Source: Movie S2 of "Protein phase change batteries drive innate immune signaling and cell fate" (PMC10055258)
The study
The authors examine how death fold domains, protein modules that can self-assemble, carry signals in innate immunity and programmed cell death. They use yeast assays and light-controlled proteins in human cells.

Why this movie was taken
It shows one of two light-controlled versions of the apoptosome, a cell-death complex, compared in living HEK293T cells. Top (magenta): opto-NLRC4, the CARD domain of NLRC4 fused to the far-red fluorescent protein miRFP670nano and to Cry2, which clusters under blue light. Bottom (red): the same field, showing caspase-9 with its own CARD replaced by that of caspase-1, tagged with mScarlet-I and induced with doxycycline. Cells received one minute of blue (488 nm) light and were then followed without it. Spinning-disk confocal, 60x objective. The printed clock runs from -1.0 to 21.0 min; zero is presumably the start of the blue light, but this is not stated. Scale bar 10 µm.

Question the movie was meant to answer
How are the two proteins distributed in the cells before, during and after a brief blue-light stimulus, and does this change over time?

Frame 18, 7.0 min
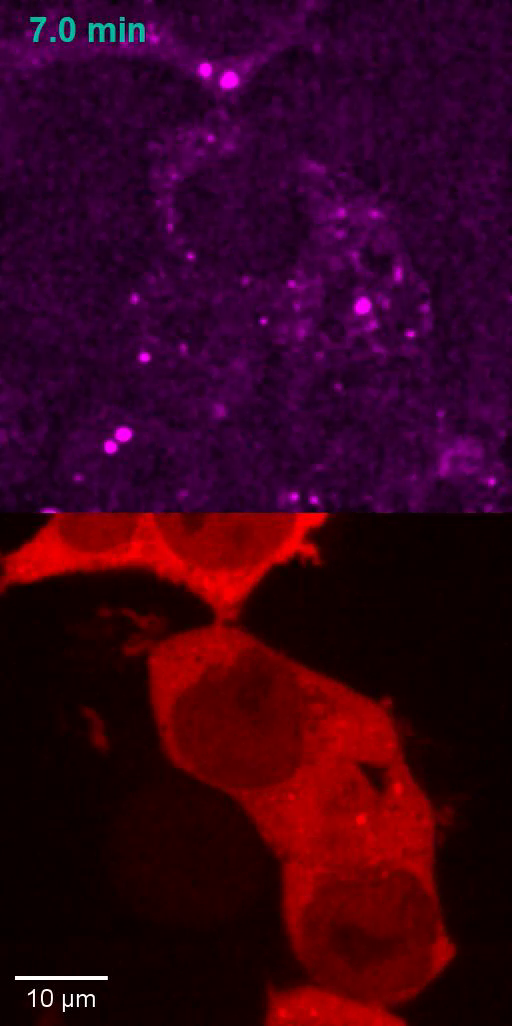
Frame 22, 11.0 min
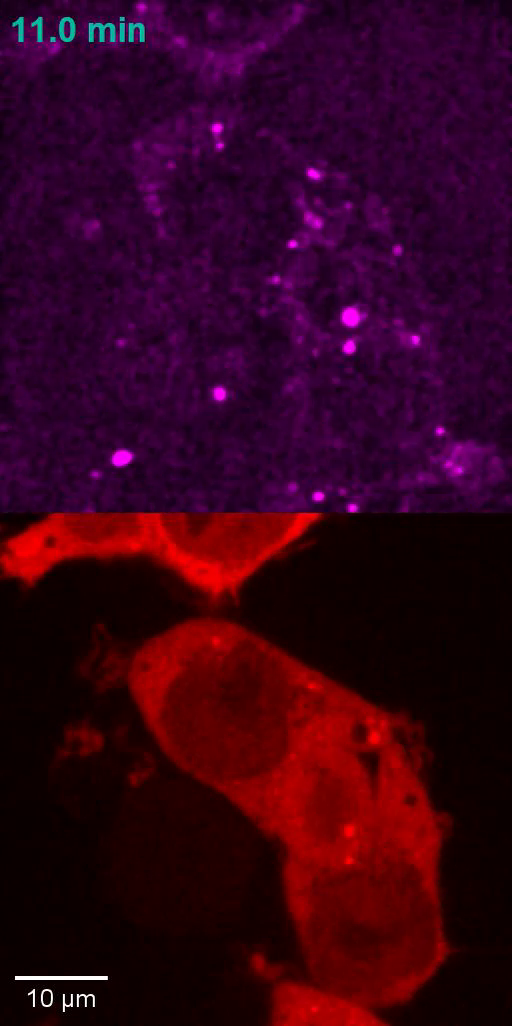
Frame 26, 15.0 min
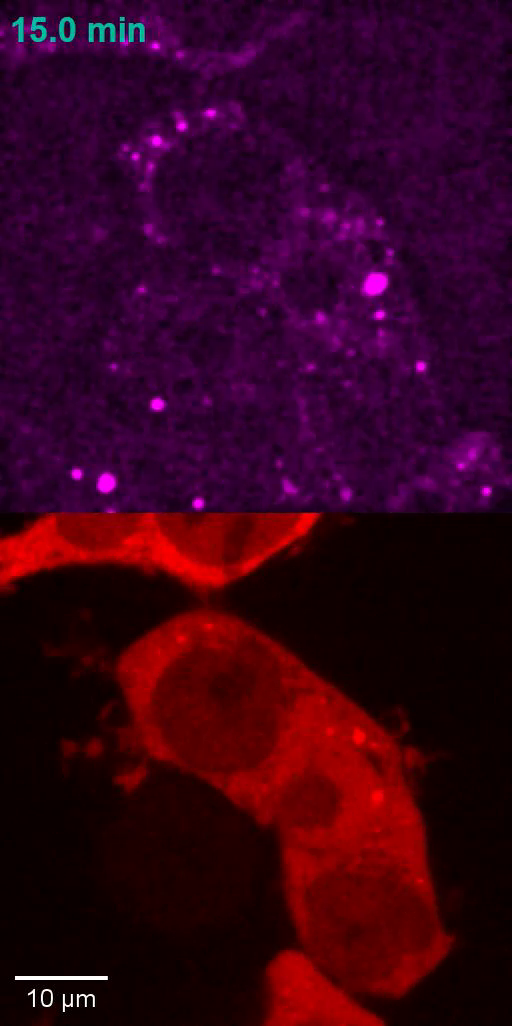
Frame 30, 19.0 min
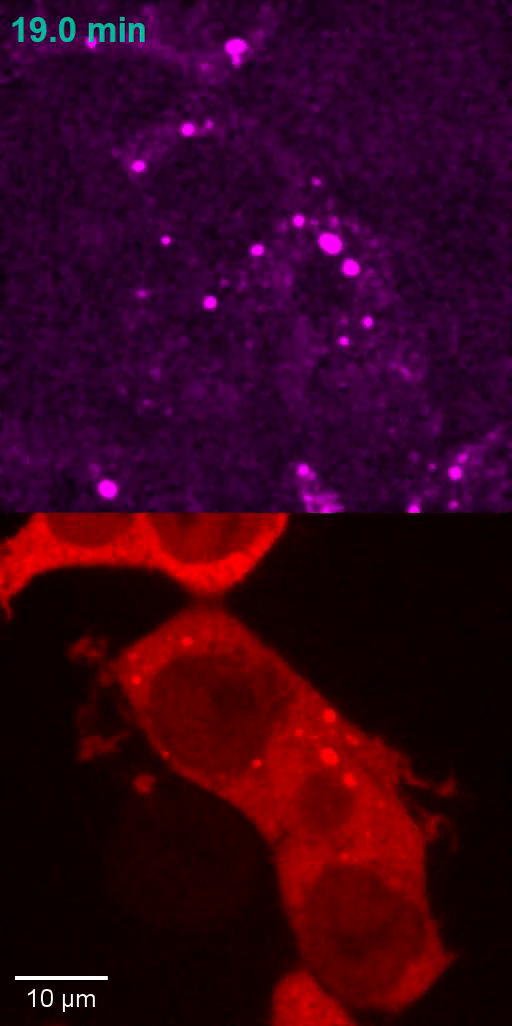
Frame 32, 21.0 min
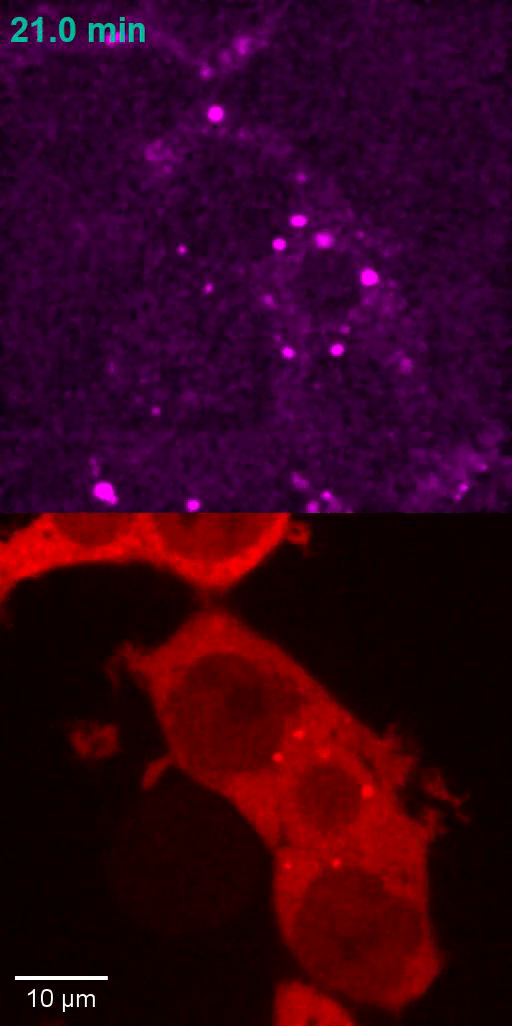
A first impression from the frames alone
A bright caspase-9 spot with little seed recurs for about eight minutes beside seed-rich clusters. Frames: a compact caspase-9 spot with little matching opto-NLRC4 is seen near the same place at 11.0, 12.0, 13.0 and 15.0 min. At 16.0 min a bright seed does coincide with caspase-9 there. At 17.0-19.0 min a seed-poor caspase-9 spot is again seen, next to a large paired cluster. Spots on neighbouring seeds show that the weak match is not a global channel shift. Inference: caspase-1 CARD may have polymerised beyond a very small seed, which would be the self-propagation largely absent elsewhere, or NLRC4 may be acquired after caspase-9. Knowledge: mScarlet is acid-tolerant, so a lysosome or autophagosome holding the chimera is a strong alternative. Continuity of one spot is not proven.

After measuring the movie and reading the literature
A bright caspase spot with little seed
In one human cell, a bright caspase-9 spot recurs in 7 one-minute frames with far less light-controlled seed protein than nearly all equally bright spots; whether it is one lasting object, a stored vesicle, an aggregate or a self-growing death complex was not tested.

What could not be tested comes first. No organelle marker, z-stack, bleaching test or CARD mutant accompanies this movie, and it has one pre-light frame. The cause of the spot is therefore open, and so is whether it is one object. 

What is seen is narrow but real. In one cell, near the dark gap, a bright caspase-9 spot is found in 8 of 9 frames between 11 and 19 min and is seed-poor in 7 of those 8. Measured the same way, 18 of 19 other equally bright caspase detections in frames 18-32 are seed-rich; the one exception lies beside the target. The channels are registered to about a pixel. The seed is weak rather than absent, since it is slightly positive in all seven frames. Frame 27 is ambiguous, and one minute before the series a seed-rich, caspase-poor spot sat at nearly the same place. Movement between exposures occurs in this movie. It is unlikely to explain frames 22, 23 and 28, but modest seeds lie about 2 um away in four other target frames. 

The reader suggested a caspase-1 CARD polymer grown from a tiny seed. The area shows no upward trend over eight minutes, though saturation weakens this test, and the spot is round. In Movie S1, native caspase-9, lacking that CARD, forms seed-poor spots before any light: 14 of 16 in frame 1. So such spots need neither light nor the caspase-1 CARD. With a vacuole beside the target in several frames and the known survival of mScarlet in lysosomes (PMC10085801), a lysosome or inert aggregate is my leading guess, at only 40%. 

Two measurements count against that guess. In S2 no caspase spot this bright exists in frames 1-17, so the body is not shown to pre-exist. And in S1 seed-poor spots are also common during light, 111 of 144, while only 12 of 24 are seed-poor at the end, so that control is weak. Polymer growth (18%), lost seed signal (17%) and exposure or plane effects (15%) all remain. 

The paper does not discuss such spots in the passages I read. Figure 3C averages each channel per cell; Figure 3D appears to include this spot unlabelled. Table S3 confirms the constructs. Only a single seed-poor spot in a light-seeded CARD chimera is left as new. A lysosome marker with z-stacks and longer pre-light imaging would decide.

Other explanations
1. Caspase-1 CARD polymer extended from a small seed, 0.18. For: slightly positive seed in 7 of 7 frames; no comparably bright spot before 7 min; chimera designed to self-assemble. Against: no growing trend in area, round not fibrous, 18 of 19 equally bright detections are seed-rich. 
2. A paired cluster that lost or had quenched its seed signal (acid compartment, photophysics), 0.17. For: seed-rich spot at nearly the same place in frame 21. Against: that spot was caspase-weak, identity unproven, neighbours keep their seed. 
3. Motion between exposures or different plane, repeated by chance, 0.15. For: likely lag at frame 20, ambiguous frame 27, modest seeds 18-22 px away in four target frames. Against: none within 30 px at frames 22-23; sharp paired spots elsewhere in the same frames. 
4. Dense cytoplasm, fold or a mixture of different objects, 0.10. For: seed/caspase 0.23-0.49 overlaps my estimate for diffuse cytosol (about 0.4). Against: compact, far above surroundings. 
Global misregistration: rejected. Bleed-through may add to the weak seed; it cannot make a caspase spot.

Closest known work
Nearest opened: PMC10085801: mScarlet and mCherry tags persist in lysosomes and can accumulate after cleavage, giving false puncta. Same: possible red-tag-only spots. Differs: C. elegans lysosomal proteins, no CARD or light. What is left as new: only that one such seed-poor spot is described in a light-seeded CARD chimera. 
PMC8184007 (opened): Bcl10 filaments and puncta contact autophagosomes; fixed T cells, different CARD protein. 
PMC12552632 (opened by passages): Apaf1 foci contain caspase-9; no seed-free caspase spots in passages read. 
PMC13012725 (opened): published source. 
PMC10318405 (opened): ASC oligomers recruit caspase-1 CARD; only its abstract and references were returned. 
Abstract only: PMC9342958 (BCL10 nucleation barrier), PMC3931630 (mCherry release in lysosomes). PMC6205419 (NLRC4 CARD nucleating caspase-1) unavailable.

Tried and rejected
Global channel shift: rejected. Exposure lag: unlikely at frames 22, 23, 28, open elsewhere; likely at frame 20. Growth: area shows no trend, but saturation limits the test. Pre-light search in S2: no bright seed-poor spot in the one frame, which counts against a pre-formed body. First comparison '17 of 17 seed-rich': withdrawn in favour of 18 of 19 with one rule for all. S1 recovery frames as support: dropped, since seed-poverty there is common during light too and only 12 of 24 at the end. A strict seed cut-off missed target frames. Top cell: saturated, not usable. S3: no caspase channel.

